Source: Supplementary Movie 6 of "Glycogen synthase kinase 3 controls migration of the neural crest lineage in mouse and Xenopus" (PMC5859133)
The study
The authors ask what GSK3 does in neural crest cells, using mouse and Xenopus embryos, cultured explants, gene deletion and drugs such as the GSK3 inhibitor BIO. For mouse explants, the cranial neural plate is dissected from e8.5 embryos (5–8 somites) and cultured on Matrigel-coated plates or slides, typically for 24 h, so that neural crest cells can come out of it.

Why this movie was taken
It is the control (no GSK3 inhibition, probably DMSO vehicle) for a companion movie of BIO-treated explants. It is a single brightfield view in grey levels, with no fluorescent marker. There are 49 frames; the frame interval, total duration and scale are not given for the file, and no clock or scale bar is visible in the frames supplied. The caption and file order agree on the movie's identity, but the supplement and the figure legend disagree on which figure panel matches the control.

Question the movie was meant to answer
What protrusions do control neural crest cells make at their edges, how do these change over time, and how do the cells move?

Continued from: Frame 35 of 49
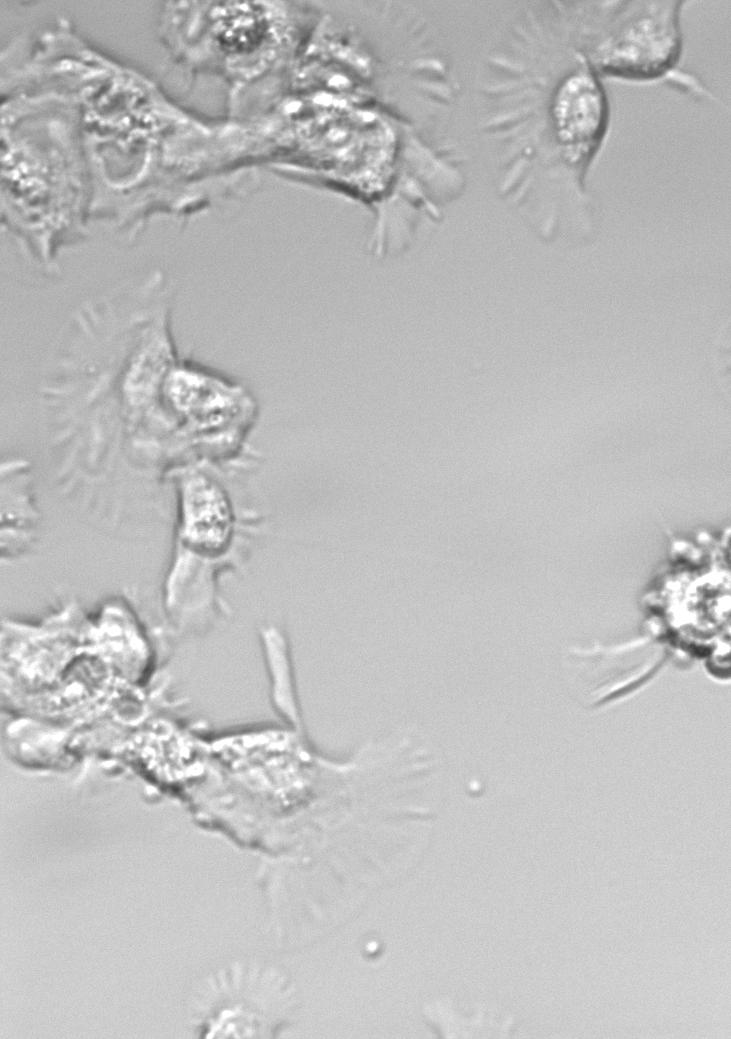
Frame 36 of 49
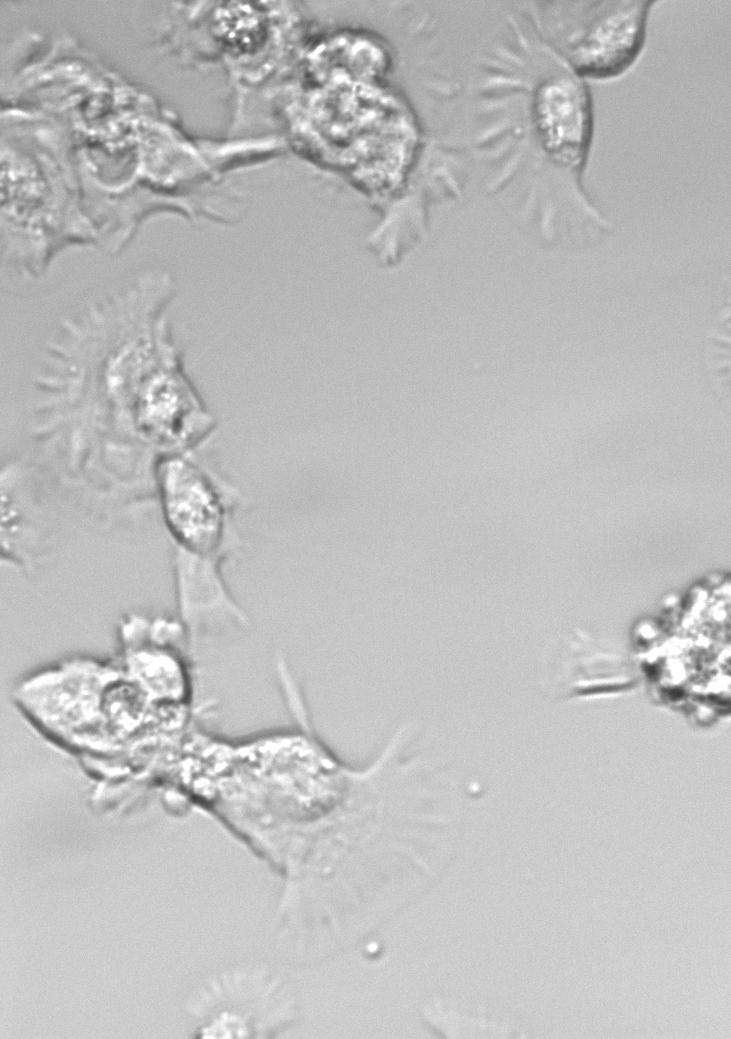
The lower-left group releases its rear. Its end, which ran out of view at frame 35, has pulled in to a smooth point, and the rounded lobe beneath it is gone as a separate body, while the far fan edges outward with the granular body following. Lost adhesion under myosin tension probably shortened the group. Its inner rounded cell now bears fresh blebs, suggesting pressure rose there, and the upper strip thins to a spike.

The small cell answers by widening its process into a flat fan in the gap, one edge reaching that blebbing cell, so the earlier retraction has not kept them apart.

In the upper-left group, the broad link between lobes contracts to a stiff rod and the outer lobe rounds up, yet its corner fan persists.

The right-hand cell's narrow process swings round, and its lower rib reaches further out as the body edge shifts slightly the same way, so protrusion there continues.

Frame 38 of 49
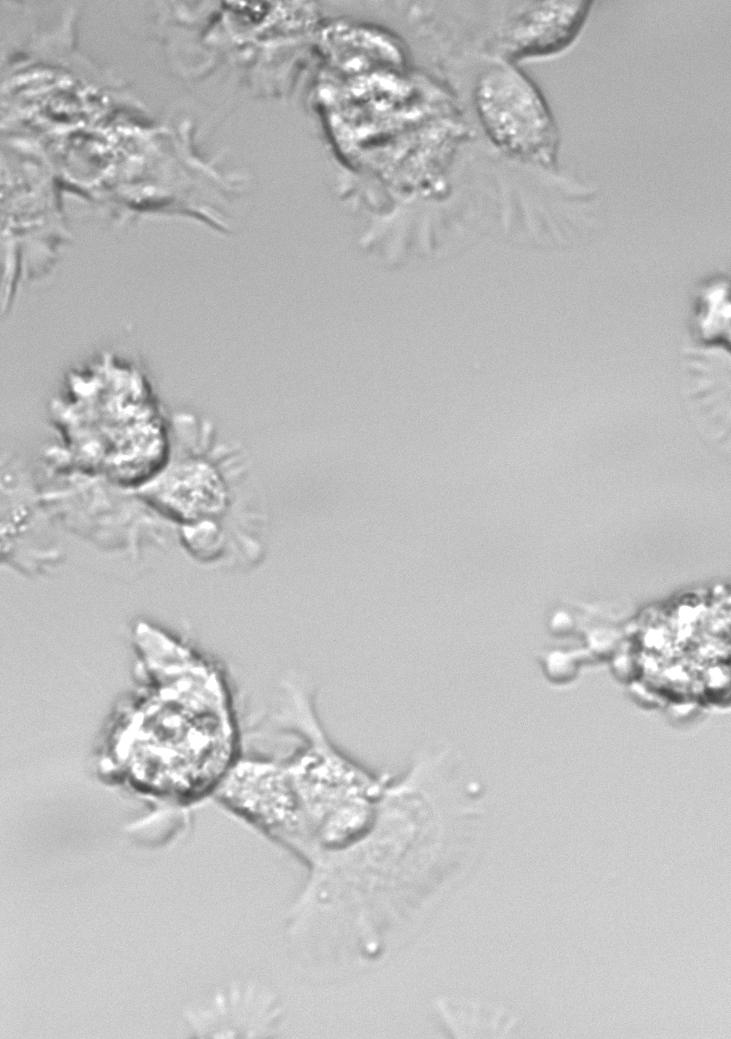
The middle cell abandons its lamella: its broad fan draws in at frame 37 and is gone by frame 38, leaving a thick, ruffled body against the small cell. Myosin contraction probably won over adhesion there. The small cell's process touches the lower-left group at frame 37, then parts and shrinks to a bleb while a ribbed fan spreads on its far side. Contact inhibition fits this reversal, but tension is also plausible, since the group's trailing cells round up at the same time and keep a point at the former contact. Meanwhile the group's leading fan advances to reach two stationary particles, so protrusion continues despite rear contraction.

In the upper-left group, the stiff rod lets go by frame 37. The freed outer lobe widens its fan and meets the upper-right cell, whose facing fan disappears while its lower fan persists: another exchange of neighbours.

The right-hand cell's process thins and ends in stalked blebs by frame 38, so this protrusion probably failed to stabilise adhesion.

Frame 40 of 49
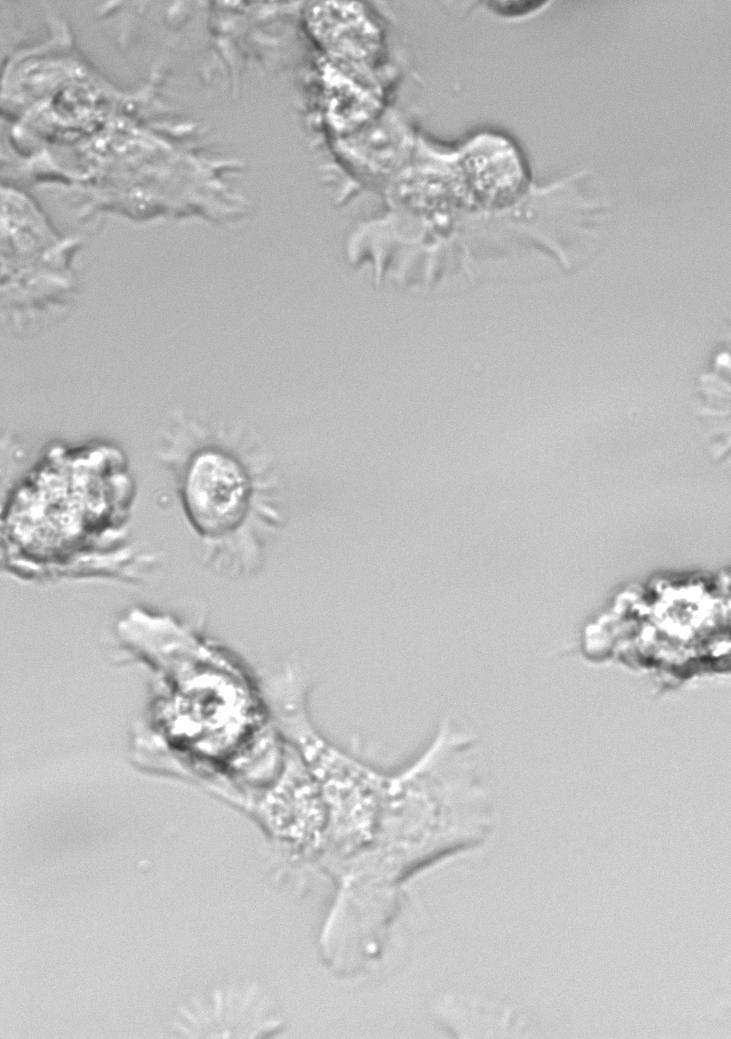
The small cell breaks free of the middle cell. It rounds up by frame 39, held by a short neck, and by frame 40 that neck has parted and the blebbing middle cell has shifted away. Ribs now surround most of the small cell, so release has not yet given it a clear front.

The lower-left group's trailing cell extends a flat process that a thin strand links to the middle cell's side at frame 39. By frame 40 the strand is gone, yet the process persists and the cell spreads. This renewed reach weakens contact inhibition as the sole cause of its earlier withdrawal. The group's leading fan splits as its middle collapses into a taut, concave edge between two lobes, probably where contractile actin pulls between lasting adhesions.

Above, the upper-right cell loses its tether to the cell behind by frame 40 and rounds against the outer lobe, and their fans form one nearly continuous front. The right-hand cell's stalked blebs draw in, supporting failed adhesion there.

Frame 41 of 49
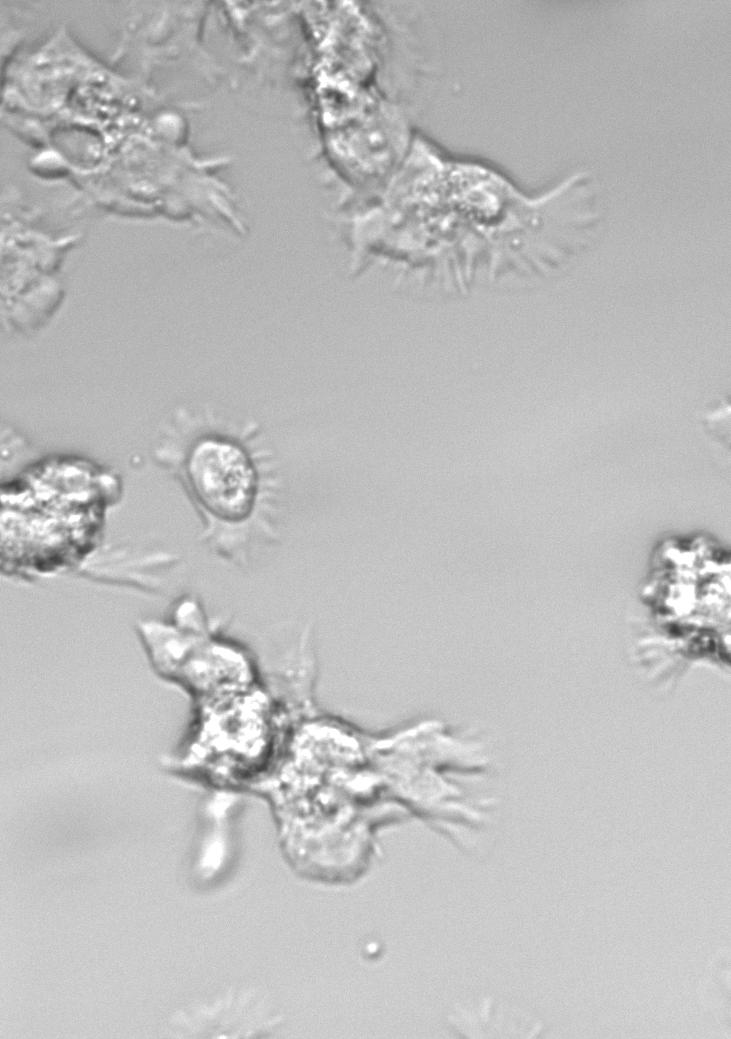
The lower-left group's front gives way in a single frame step. Its lower lobe, already separated from the other by the taut edge, pulls in completely and leaves behind the particle it covered, while the other lobe stays out but narrows to stiff ribs. The cells behind thicken as their cytoplasm gathers, so myosin tension probably outpulled adhesion at one lobe and thinned the other's lamella between its anchored ribs. The trailing cell contracts too: its flat process bunches into blebs, its side lamella shrinks to a spike, and a blurred club juts out from the group, probably held above the matrix.

Contraction is not universal. Above, the rounded upper-right cell flattens against the outer lobe, and their shared ribbed front persists, somewhat shortened. The small cell stays ringed with ribs, still without a clear front. The middle cell moves on, leaving thin, fibre-like strands where its edge withdrew. The right-hand cell recoils too, losing its blebbing point, but bears a short ribbed fringe on its gap side that could be left behind or newly protruding.

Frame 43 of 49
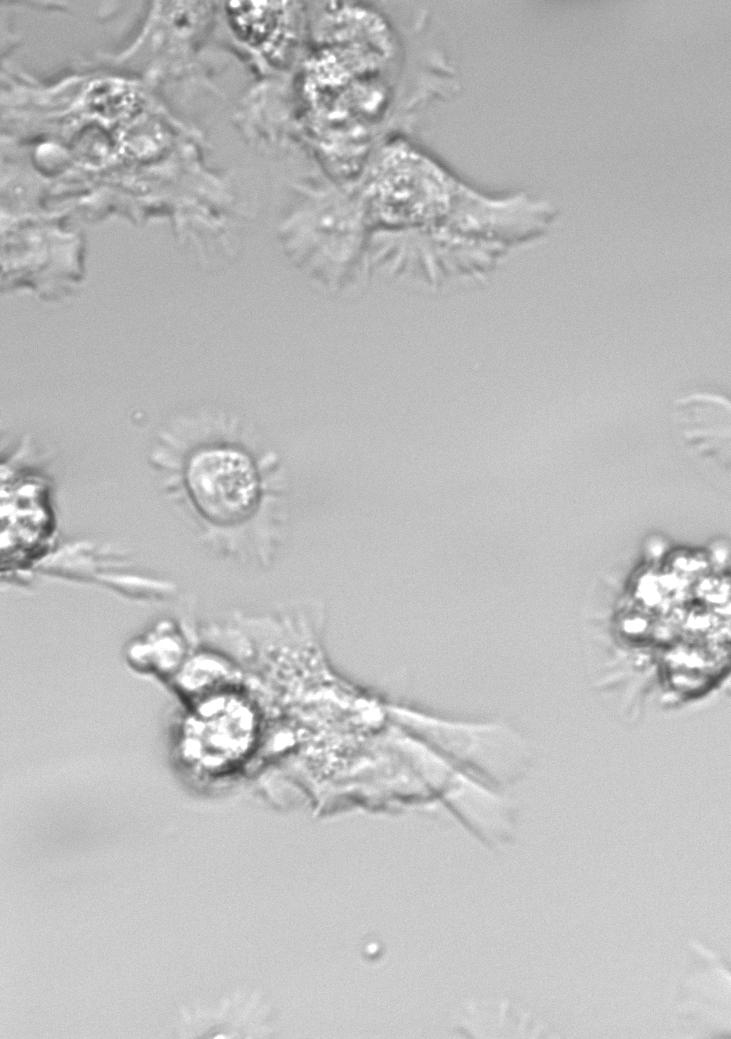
The lower-left group rebuilds its front within two frames while its trailing side contracts. The leading cell flattens: its thick lower lobe folds up as a ruffle and thins, a fringed lamella opens on the upper side, and the remaining ribs lengthen into two thin lobes, probably through renewed Arp2/3-driven actin and fresh adhesions. Its neighbour draws in the raised club and rounds into a nearly smooth sphere, and the process beyond shrinks to blebs. Myosin contraction explains this, but preparation for division cannot be excluded.

The upper-left group also respreads, replacing stiff spikes with a broad fringe. The upper pair's shared front divides into two fans at a visible cell border, while its outer side narrows to a point.

The small cell keeps its ring of ribs without choosing a front. The middle cell moves off, stretching a process whose tip stays put, like a rear attachment. The right-hand cell reverses its withdrawal and shifts back toward the gap behind a lengthening fringe, which makes that fringe a true protrusion.

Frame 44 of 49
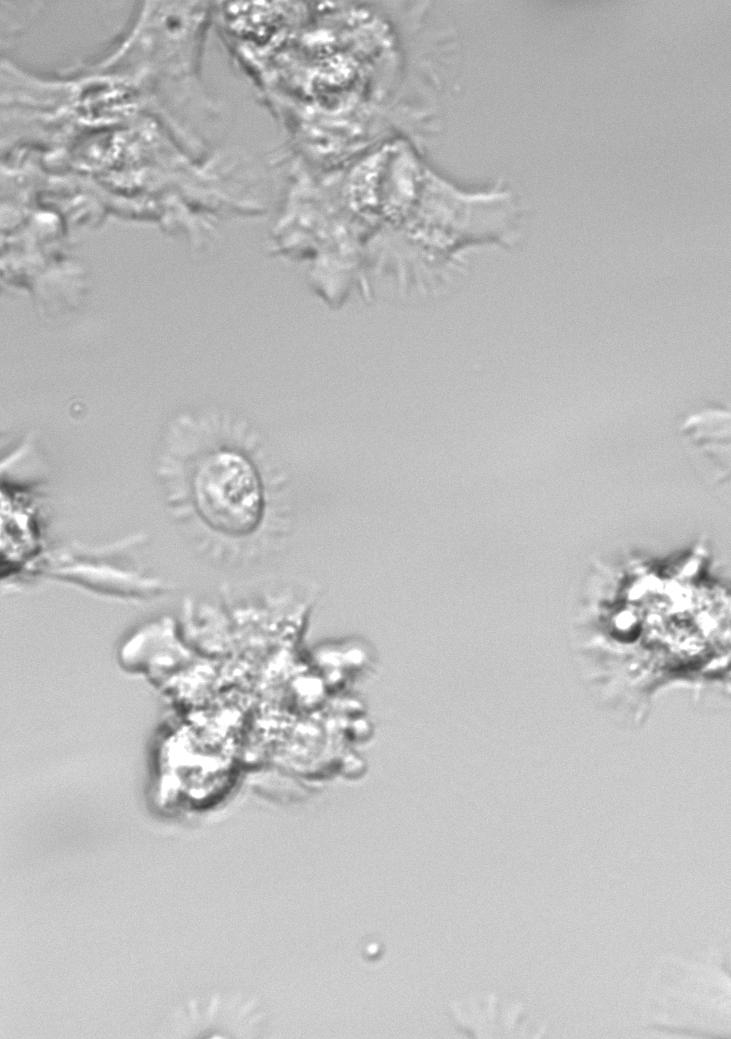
The lower-left group's leading cell loses its front in one frame step: both thin lobes pull in completely, and round blebs crowd the edge that had borne them. The two lobes were probably the last adhesions resisting myosin tension. When they let go, the contracting cortex would have raised internal pressure and lifted membrane into blebs. The cell's upper fringe survives, so adhesion there holds while the former front fails, and the rebuilt front proved brief. Its rounded neighbour loses its spherical outline and becomes oblong, which weakens the idea of rounding for division. The trailing blebs broaden into a smoother lobe.

In the upper pair, one fan crumples into ruffles and the side arm shortens, while the upper-left group sends a pointed process toward them. The right-hand cell widens its gap-facing fringe. The middle cell withdraws further as its process tip stays nearly fixed, supporting a rear attachment. The small cell keeps an almost even ring of ribs, protrusive but still unpolarised.

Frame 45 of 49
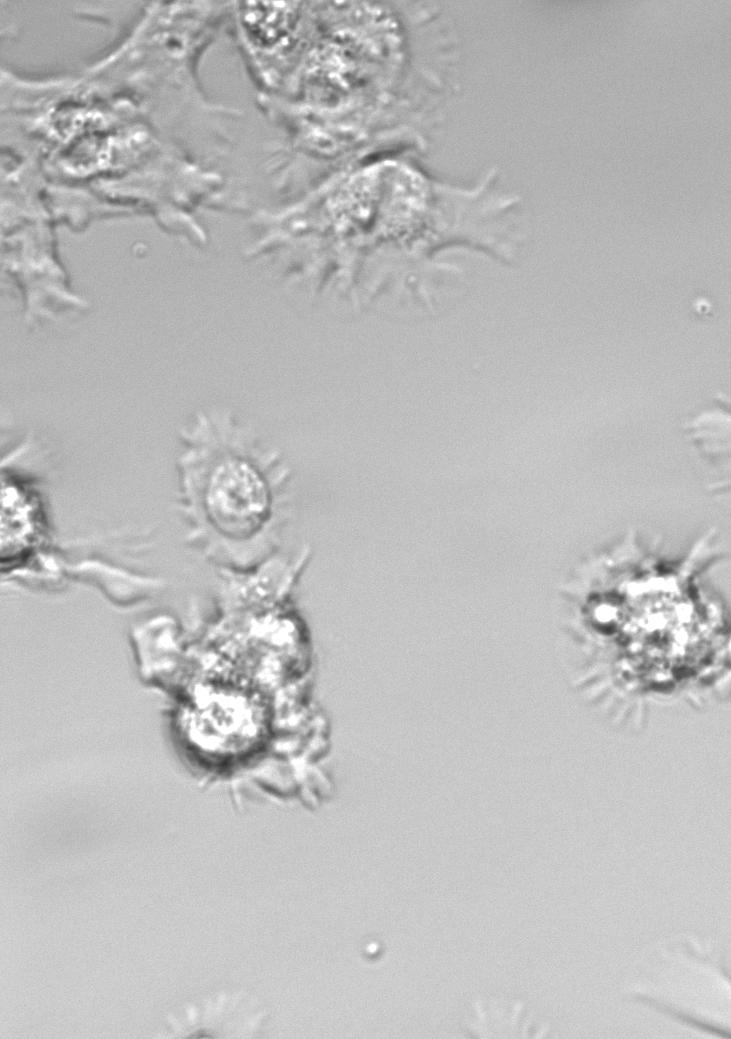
The lower-left group's leading cell clears its blebs in one frame step and redirects protrusion toward the small cell. In blebs generally, a new actin cortex forms under the lifted membrane and is drawn in, probably by myosin, over a minute or two (PMC4632591). Here the round blebs give way to a smoother, compact flank, with wrinkled folds and short fingers below. The surviving upper fringe narrows into a granular process that meets the small cell's rim at a dark border, and the small cell's ring lengthens along that axis while keeping its ribs. Contact has not yet made either edge retract. The rounded neighbour is nearly spherical again, so I was too quick to discount division; contractile rounding remains equally possible.

The upper pair recovers, replacing its crumpled fan with a broad ribbed fringe around two bodies that lie side by side under a crease, although its side arm hollows between two spikes. The upper-left group's pointed process shortens as another lobe stretches outward. The middle cell's process turns wavy with its tip still fixed, suggesting that tension on this rear attachment has eased.

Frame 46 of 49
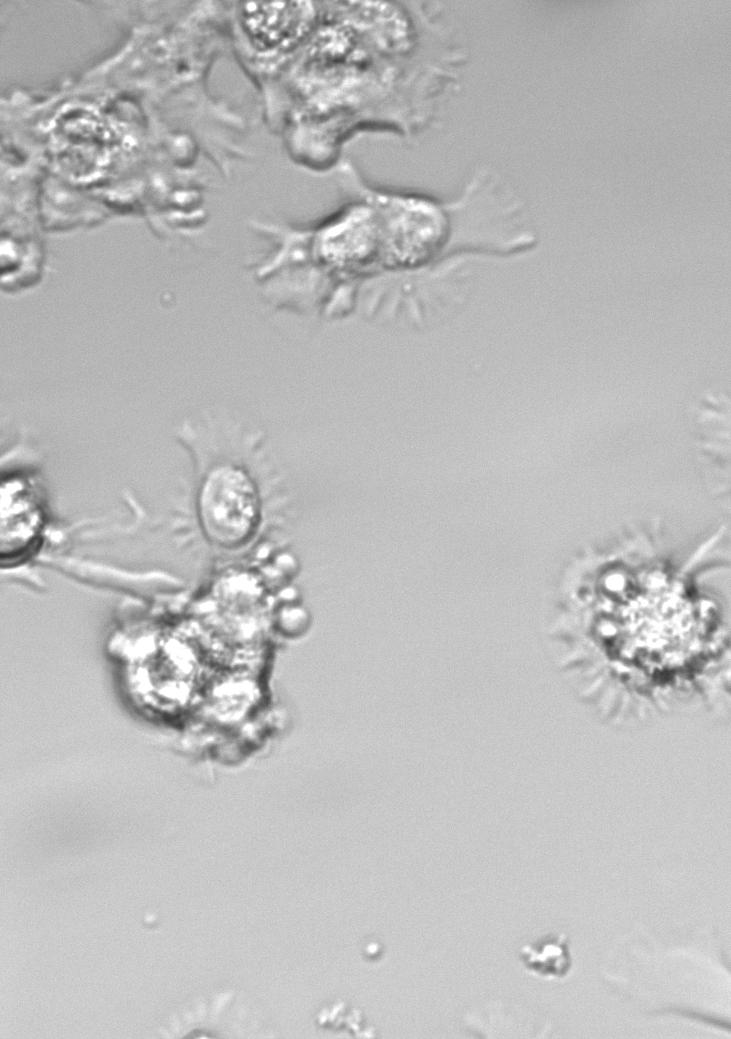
The lower-left group contracts as a whole, and its new reach toward the small cell fails within one frame step. The granular process and its spike collapse into a thick lobe with a cluster of round blebs, while the lower folds and the flat trailing lobe pull in. Myosin tension probably overcame weak adhesions and raised pressure there. Contact inhibition could contribute, but the contraction extends far from the contact, and the small cell stays close and keeps its ribs on its free sides. The rounded neighbour is irregular again, so repeated contractile rounding now seems likelier than division.

The upper pair leaves the column of cells behind it, trailing a thin strand and exposing a blunt, bulging end on the column. Its two oval bodies stay pressed together, and its side fan and ribbed fringe hold, so these are probably two cells moving as a unit, although one cell with two nuclei cannot be excluded. The upper-left group's outstretched lobe rounds up and its neighbouring edge blebs.

The middle cell's process straightens and its tip now meets the displaced group, so it is not simply a fixed rear attachment. The right-hand cell keeps its gap-facing fringe while blebbing.

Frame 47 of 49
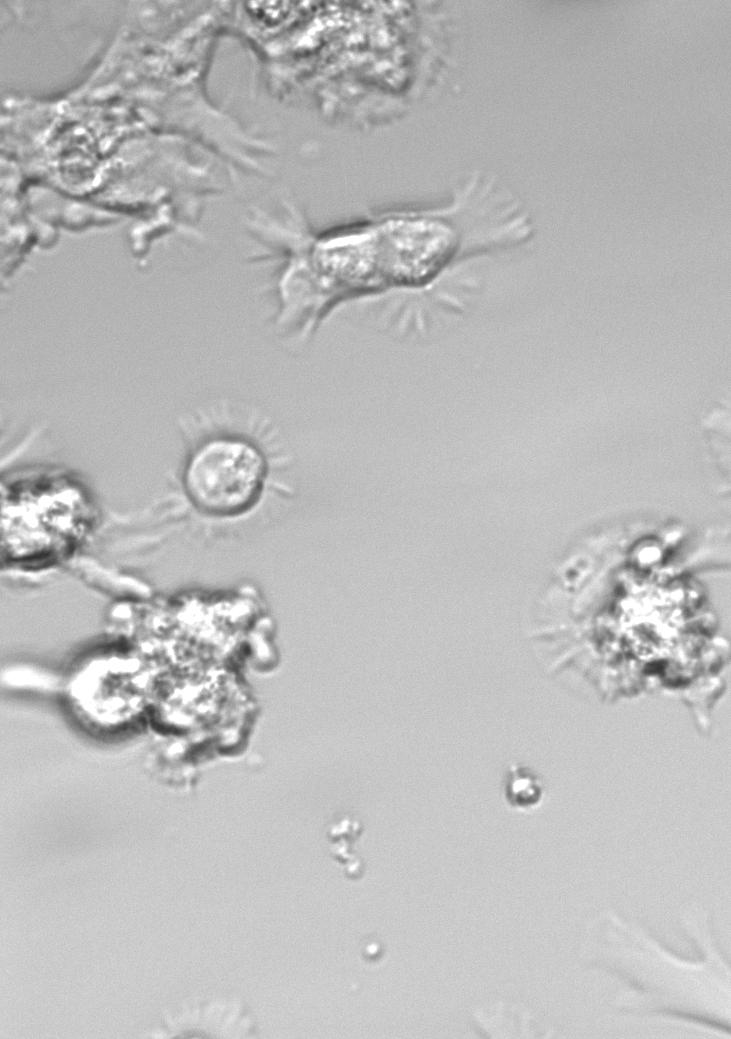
The cells swap contacts again, and the small cell parts from the lower-left group without losing its protrusions. It rounds up as a clear gap opens. Its free-side ribs persist, and faint strands now run from it toward the middle cell. Separation fits contact inhibition, but the group's own recoil explains it equally well.

The middle cell's body moves back toward the group as its process becomes shorter and thicker, with the tip still at the group. The process therefore probably acts as a contractile link, its contact holding while myosin shortens it. In the group, the round blebs shrink to a few elongated knobs, consistent with cortex regrowth and retraction, while the rounded neighbour pushes out a thick process, apparently above the matrix. That makes division still less likely.

Above, the strand between the upper pair and the column is gone. The column's bulging end draws in and a short fringe replaces it. The pair's two bodies lie end to end with a fan at each outer end; if they are two cells, each points away from the other, as contact inhibition predicts, yet they stay joined. The upper-left group flattens its blebbing lobes and extends a ribbed fan. The right-hand cell broadens its gap-facing lamella, despite some remaining blebs.

